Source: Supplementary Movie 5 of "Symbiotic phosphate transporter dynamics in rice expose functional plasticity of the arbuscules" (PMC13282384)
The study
The authors image living rice roots colonised by arbuscular mycorrhizal fungi. Inside root cortical cells the fungus forms arbuscules, branched structures enveloped by a plant-derived peri-arbuscular membrane. The authors ask when and where the rice phosphate transporter PT11 is present there.

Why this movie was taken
It is one of several time-lapses following individual arbuscules, to complement snapshots of excised roots. Rice co-expressing pSCAMP:eGFP-SCAMP and pPT11:PT11-mRFP1 was colonised by Rhizophagus irregularis in an AMSlide3 chamber and imaged non-invasively by confocal microscopy. Green is eGFP-SCAMP, used as a general marker of the peri-arbuscular membrane; it can also label the plasma membrane. Magenta is PT11-mRFP1, plus autofluorescence; overlap with green looks whitish. mRFP1 tolerates acidic compartments better than eGFP. Single merged panel; images every 2 h over 52 h, with the time printed. Scale bar 20 µm. Whether frames are projections or single planes is not stated for this movie.

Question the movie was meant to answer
How do the distributions of the transporter and the membrane marker change, if at all, over the life of an arbuscule?

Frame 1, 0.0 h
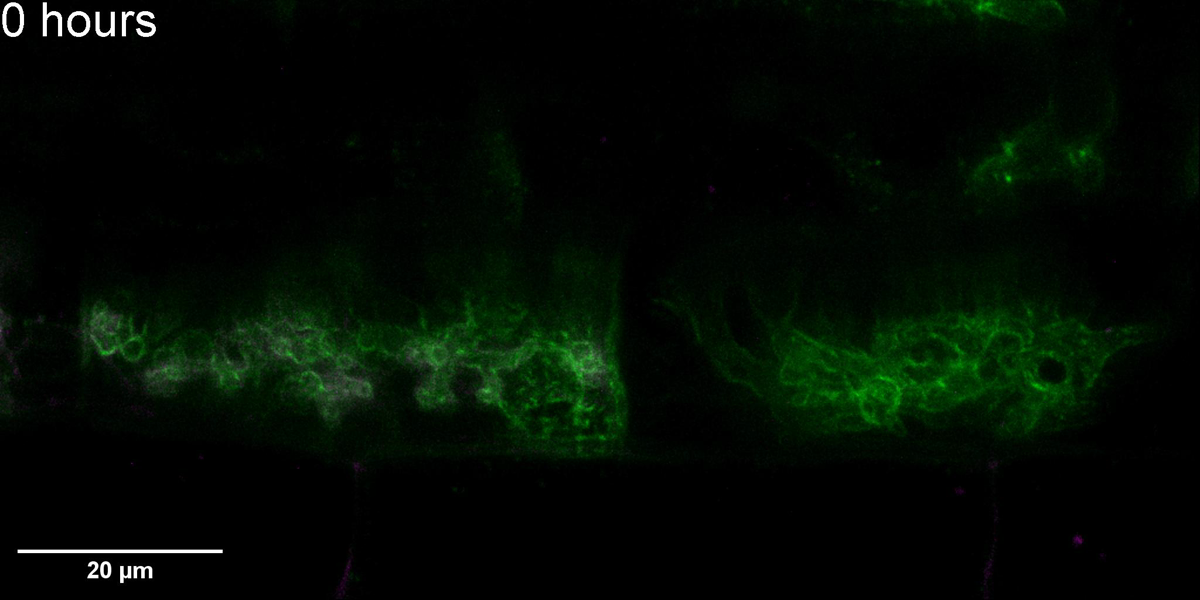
Each rice cortical cell here hosts, or may be about to host, an arbuscule, a tree-like fungal hypha that never enters the plant cytoplasm because the cell builds a peri-arbuscular membrane around every branch. In working arbuscules, the fungus releases phosphate into the narrow space outside this membrane, and PT11, a proton-coupled transporter, carries it into the plant cell. Individual arbuscules last only days before they collapse and are cleared (PMC6224560), so 52 h can cover much of a life cycle. Following PT11-mRFP1 against eGFP-SCAMP tests whether the transporter arrives and leaves with the membrane or on its own schedule.

At the start, two neighbouring cells in one file differ. The left cell carries PT11 in clumps that overlap with or sit beside SCAMP-outlined loops, which fits a developed arbuscule with PT11 on its branches. Its far end has a SCAMP-rich, PT11-poor mesh of strands and puncta around a dark oval. That is probably cytoplasm gathered around the nucleus rather than bare peri-arbuscular membrane. The right cell has abundant SCAMP in a dense network with thin strands running outward, probably cytoplasm crossing the vacuole, but no clear PT11. That could be a young arbuscule whose membrane precedes PT11, or an old one that has lost it; SCAMP also marks other membranes, so one frame cannot decide.

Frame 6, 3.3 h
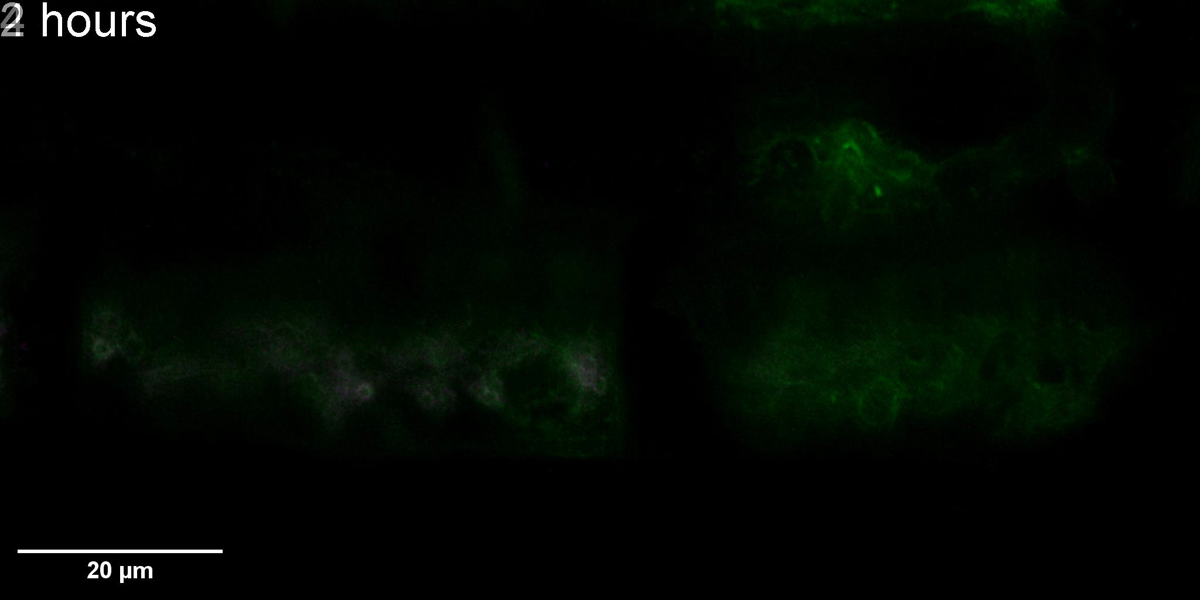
Both arbuscules keep their layout while their SCAMP signal drops steeply, so collapse is not the simplest reading. In the right cell the round unlabelled gap and the ring-like loop stay in place as the membrane network around them blurs and dims. Wall autofluorescence below fades too, so a shift in focal depth probably explains much of the loss, although eGFP bleaching or real membrane change could contribute.

In the left cell, PT11 clumps and a small PT11-positive ring remain on the same branches and now stand out because SCAMP has faded more. That fits retained transporter, but unequal bleaching or focus could also produce it. The right cell still shows no clear PT11.

In the cell row above, SCAMP gathers into a dense, looped mass joined to thin strands, while brighter spots farther along that cell fade. Cytoplasm and membrane may be collecting there, possibly ahead of fungal entry or early branching, though a focal shift could also reveal it. It has no visible PT11.

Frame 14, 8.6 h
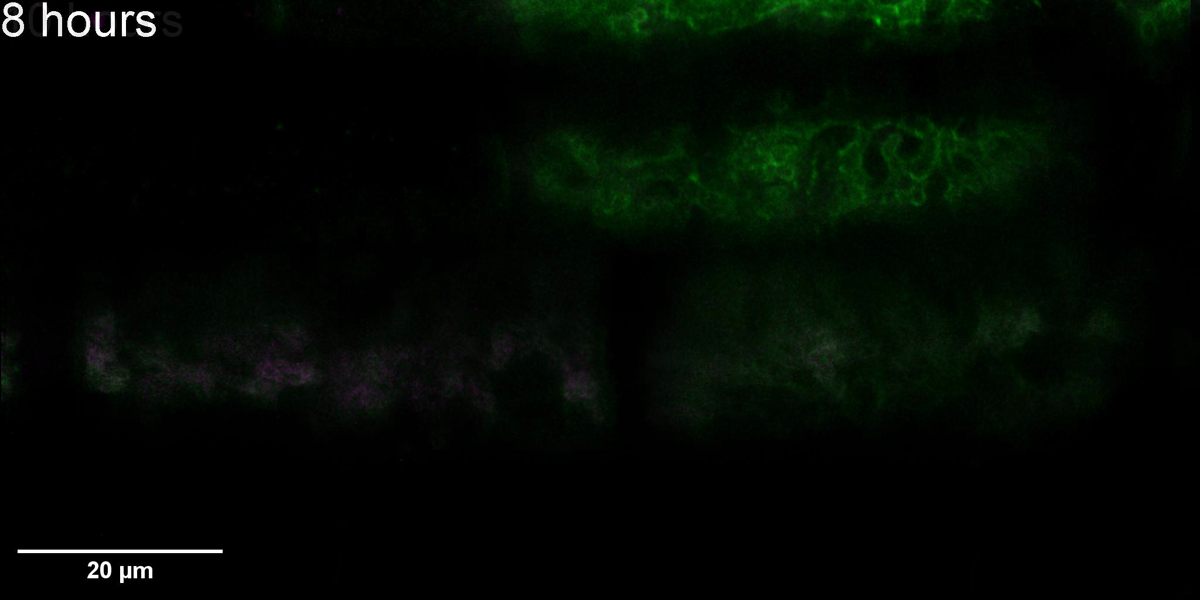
In the upper cell, an arbuscule is probably branching out, and the plant is building membrane around it without detectable PT11 so far. The SCAMP mass stays compact until the 4 h time point, then spreads toward one end of the cell by 6 h and along both directions by 8 h, growing from about 20 to 50 µm long and resolving into loops and tubes around dark cores, as expected if membrane wraps hyphal branches. This stepwise spread favours growth, although a focal shift could reveal branches already present.

The lower right cell now carries faint whitish patches, first clear at 6 h and still present, dimmer, at 8 h. These suggest PT11 is arriving on membrane that SCAMP already marked, so the young-arbuscule reading gains ground over an old one that had lost its transporter.

The lower left cell keeps PT11 along its length while SCAMP weakens further; its round gap persists, so gross collapse is not evident.

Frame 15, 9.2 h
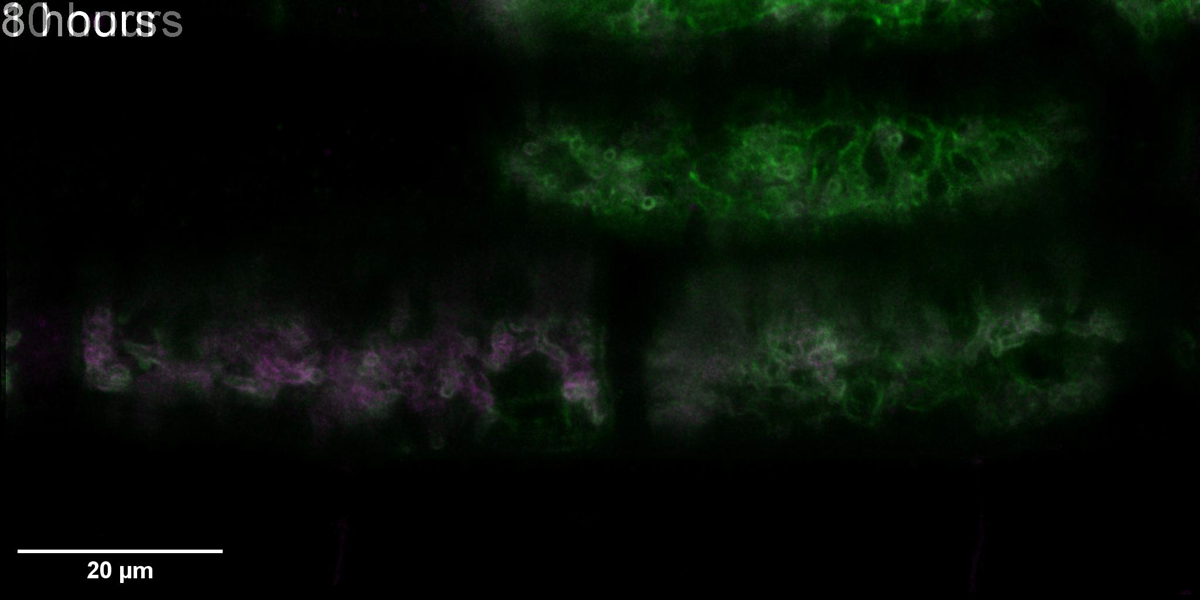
The upper cell is probably starting to place PT11 on its new peri-arbuscular membrane, hours after SCAMP first marked it. This frame blends the 8 h and 10 h images, and as the later one comes in, whitish signal appears on small rings and patches, most clearly at the end of the cell nearer the left-hand arbuscule. The rings are probably fine branches in cross-section. The membrane around the larger dark cores stays mostly SCAMP only, as expected if PT11 favours fine branches over trunks, as PT4 does in Medicago.

Both lower arbuscules also brighten and sharpen, and wall autofluorescence returns, so better focus may exaggerate PT11's arrival. Crisp SCAMP loops reappear around PT11 in the lower left cell, so its earlier SCAMP fading was largely optical, not membrane loss. In the lower right cell, PT11 now overlaps resolved membrane loops, strengthening the young-arbuscule reading, though its diffuse whitish haze is not clearly membrane-bound.

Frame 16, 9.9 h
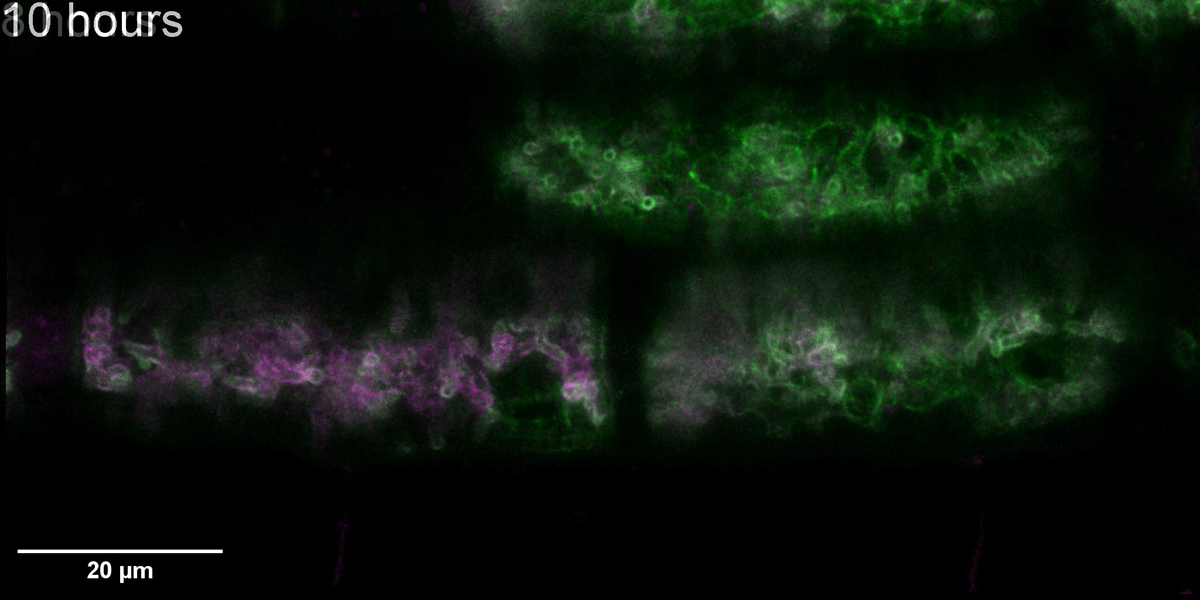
The arbuscules show no new step here: about three-quarters of this blend is now the 10 h image, so the brightening since 9.2 h is mostly that image coming through, not fresh PT11 arriving within 40 minutes. The clearer view does show the three cells with different balances of transporter to membrane marker. PT11 dominates along most of the lower left arbuscule, shares clustered small loops with SCAMP in the lower right one, and is only faint in the upper one. If these are successive stages, PT11 accumulates as an arbuscule matures, but this remains an inference across cells.

PT11 is also uneven within the upper cell. Some rings and patches carry both proteins, while a bright ring and the thin strand near the cell's middle stay mostly SCAMP, so small size alone does not predict PT11. That strand could be cytoplasm or plain plasma membrane. The lower right cell's smooth haze shows no resolved membrane and is probably out-of-focus arbuscule or autofluorescence, so it is weak evidence for PT11.

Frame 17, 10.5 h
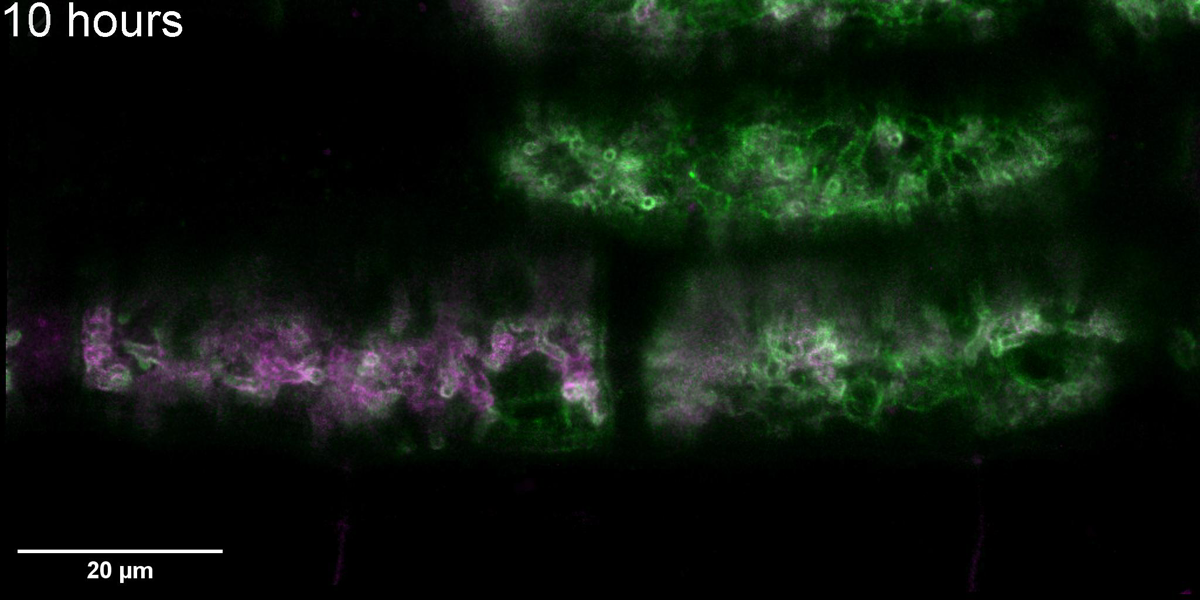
The arbuscules did not visibly change, because this is still the 10 h image, now free of the fading 8 h one, and the slight brightening is just that blend finishing. It does remove one doubt: the overlap of PT11 with SCAMP cannot come from mixing two time points. In the lower right cell, both proteins lie on the same clustered loops, as expected if PT11 sits in peri-arbuscular membrane around fine branches, while neighbouring loops in that cluster remain mostly SCAMP.

The clean image also tests whether better focus alone explains the upper cell's PT11. Relative to SCAMP on the same loops, PT11 has risen about fivefold there since 8 h, but only about 1.6-fold in the lower right cell and hardly at all in the lower left. Refocusing should not favour one cell so strongly, so the upper cell is probably receiving PT11. It still carries less than half as much PT11 per SCAMP as the lower left arbuscule, and its brightest ring and thin strand stay mostly SCAMP, so delivery looks young and patchy. Faint autofluorescence and the dimness of the 8 h image limit the estimate.

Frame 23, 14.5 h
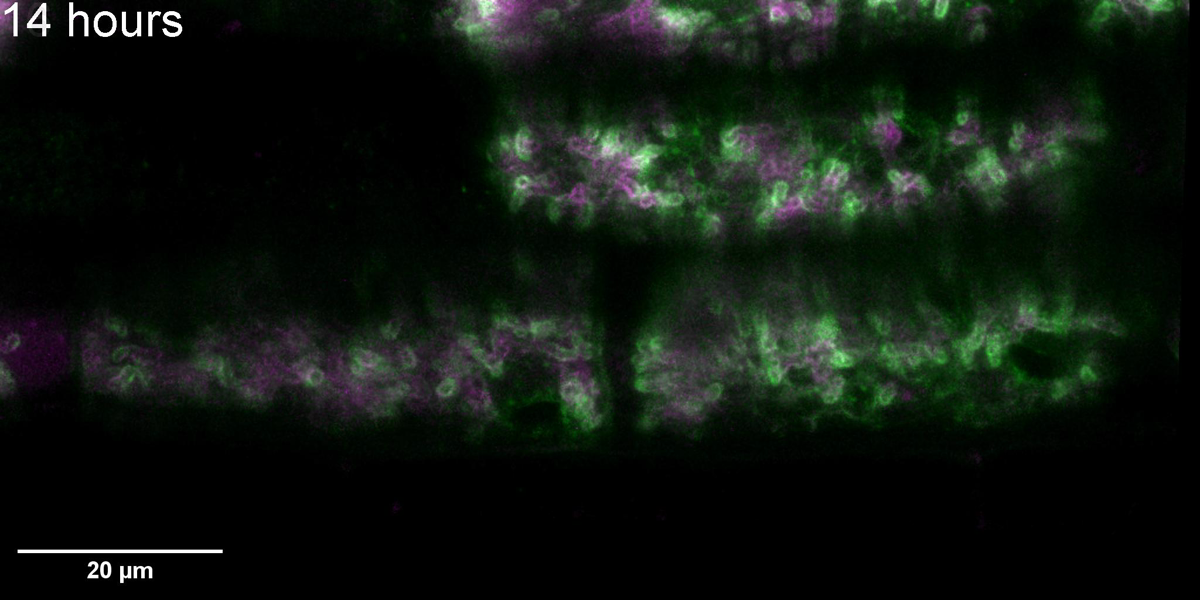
The upper cell is loading PT11 onto membrane that SCAMP marked hours earlier. On its loops, PT11 relative to SCAMP rises by about a third from 10 to 12 h and then holds; the further gain by 14 h comes mainly as strong patches between and behind the loops, probably blurred branches. Meanwhile the fine SCAMP mesh gives way to thicker loops and short tubes, probably wrapped fine branches. Several outward-facing loops remain mostly SCAMP, perhaps the newest tips awaiting PT11. A fourth arbuscule, only partly in view in the row above, repeats the order: SCAMP alone through 8 h, PT11 on its loops at 10 h and more by 14 h.

The lower left arbuscule goes the other way: its PT11 falls by about 40% while SCAMP loops stay distinct but lose about a quarter of their signal. Opposite trends in one field argue against a uniform detector change, but wall autofluorescence fades again, so focal drift or bleaching could explain this loss; early PT11 removal is only a possibility.

In the lower right cell, the haze near the shared end wall resolves into SCAMP-lined, finger-like branches. Growth or a focal shift could reveal them, while PT11 relative to SCAMP does not rise further.

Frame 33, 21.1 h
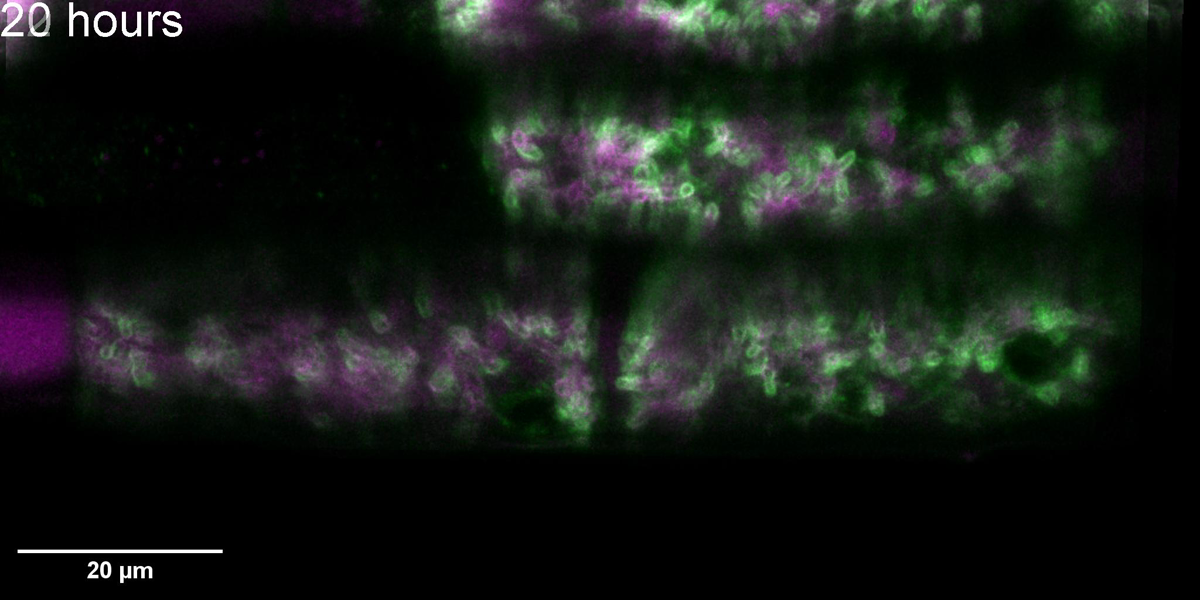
In the cell beyond the far end of the lower left arbuscule, PT11-mRFP1 or its fluorescent remains may be collecting in the vacuole. At 14 h that cell showed a few ring-like membranes beside a diffuse signal; these fade by 18 h, while a smooth PT11-channel signal without SCAMP strengthens through 20 h. mRFP1 would survive an acidic lumen that quenches eGFP, so membrane turnover in a declining arbuscule is plausible. Autofluorescence or a focal shift in this barely visible cell could look similar.

The upper arbuscule is still extending and rearranging its fine branches. By 20 h, finger-like SCAMP-lined tubes project from PT11-rich centres, including one star-shaped cluster, and many tips remain mostly SCAMP. This fits PT11 reaching newer membrane later, although some central signal is blurred.

The lower left arbuscule regains PT11 signal by 16 h and keeps its clumps through 20 h, which counts against early removal. The lower right arbuscule looks dimmer overall, yet its loops now carry about as much PT11 per SCAMP as the upper one's, so it is not clearly behind. In the upper-row cell beside the upper arbuscule, which has no arbuscule in view, small round PT11-channel bodies without SCAMP appear by 20 h. Such bodies are probably autofluorescent.

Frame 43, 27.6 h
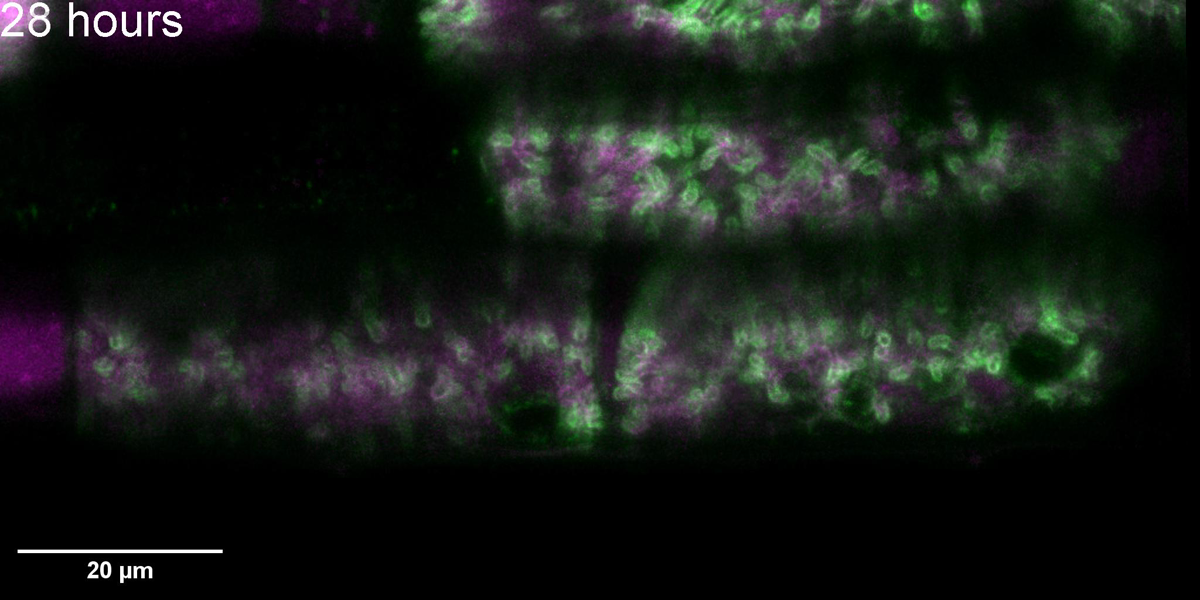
The three arbuscules remain active structures rather than collapsing: none visibly shrinks or loses its network of SCAMP-lined branches over these eight hours. In the upper cell, the branch tips reorganise faster than the arbuscule as a whole. The star-shaped cluster persists at 22 h, gives way to forked tubes around 24–26 h and is rearranged again by 28 h. Hyphal growth with rebuilding of the surrounding membrane could do this, though small focal shifts could also bring different branches into view. PT11 stays patchy there, and its level relative to SCAMP on the loops is flat, so loading has levelled off.

The lower right cell shows slightly more PT11-channel signal, but it builds up between the loops while PT11 on the loops holds steady relative to SCAMP. The gain is therefore diffuse signal, from out-of-focus branches or the vacuole, rather than clear loading of more transporter. The lower left arbuscule retains its PT11 clumps.

In the cell beyond it, the smooth PT11-channel signal persists without recovery of SCAMP, and a similar signal strengthens in another cell at the top edge of the field. That makes a brief focus artefact less likely, but cannot separate vacuolar mRFP1 from autofluorescence.

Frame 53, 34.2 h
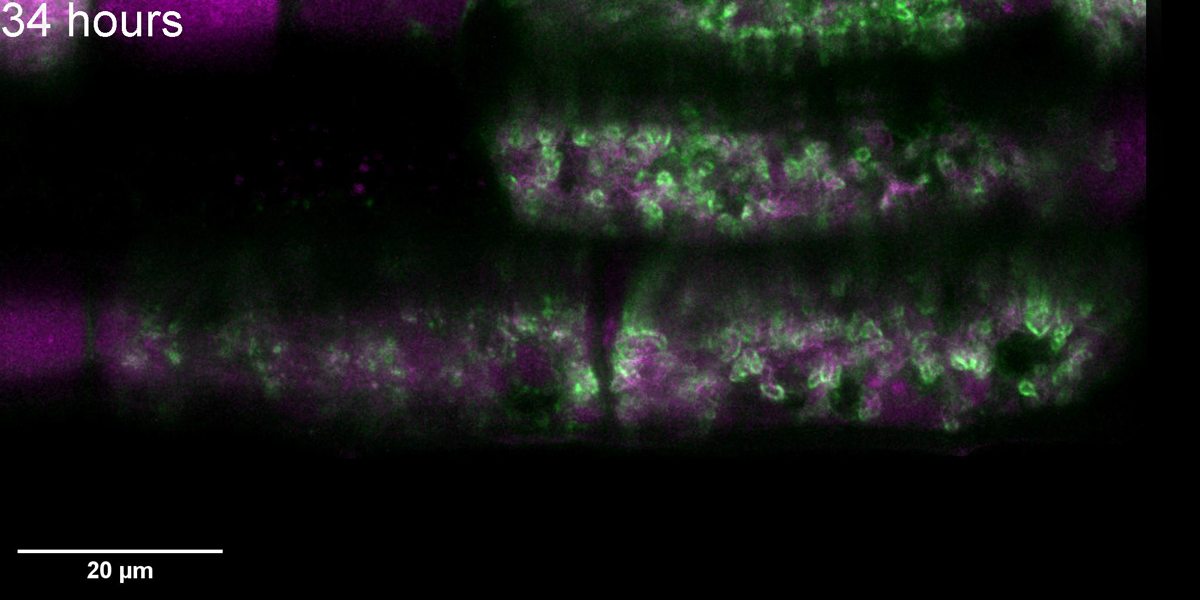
The lower left arbuscule, the one that carried PT11 from the start, is probably beginning to collapse. Its SCAMP membrane still outlined small loops at 32 h; by 34 h most of these have given way to scattered puncta, while smoother PT11-channel signal fills the space between them. The upper and lower right arbuscules keep crisp loops in the same image, so detector change or field-wide defocus is unlikely, although a local tilt could contribute. Vesiculating peri-arbuscular membrane would look like this. If its proteins are going to the vacuole, acid would quench eGFP while mRFP1 persists, so the diffuse signal need not be functional PT11. That makes vacuolar mRFP1 more plausible in the cell beyond it, too.

The partly visible arbuscule in the row above is also declining: its PT11 falls relative to SCAMP, and by 34 h it has lost the loops at one end, which fits transporter loss at the start of collapse.

The lower right arbuscule stays intact; the extra PT11-channel signal lies between its loops, while PT11 on the loops does not rise. In the upper cell, elongated tubes give way to rounder loops, and a PT11-rich branch with little SCAMP stands out, perhaps local turnover or branches seen at another angle.

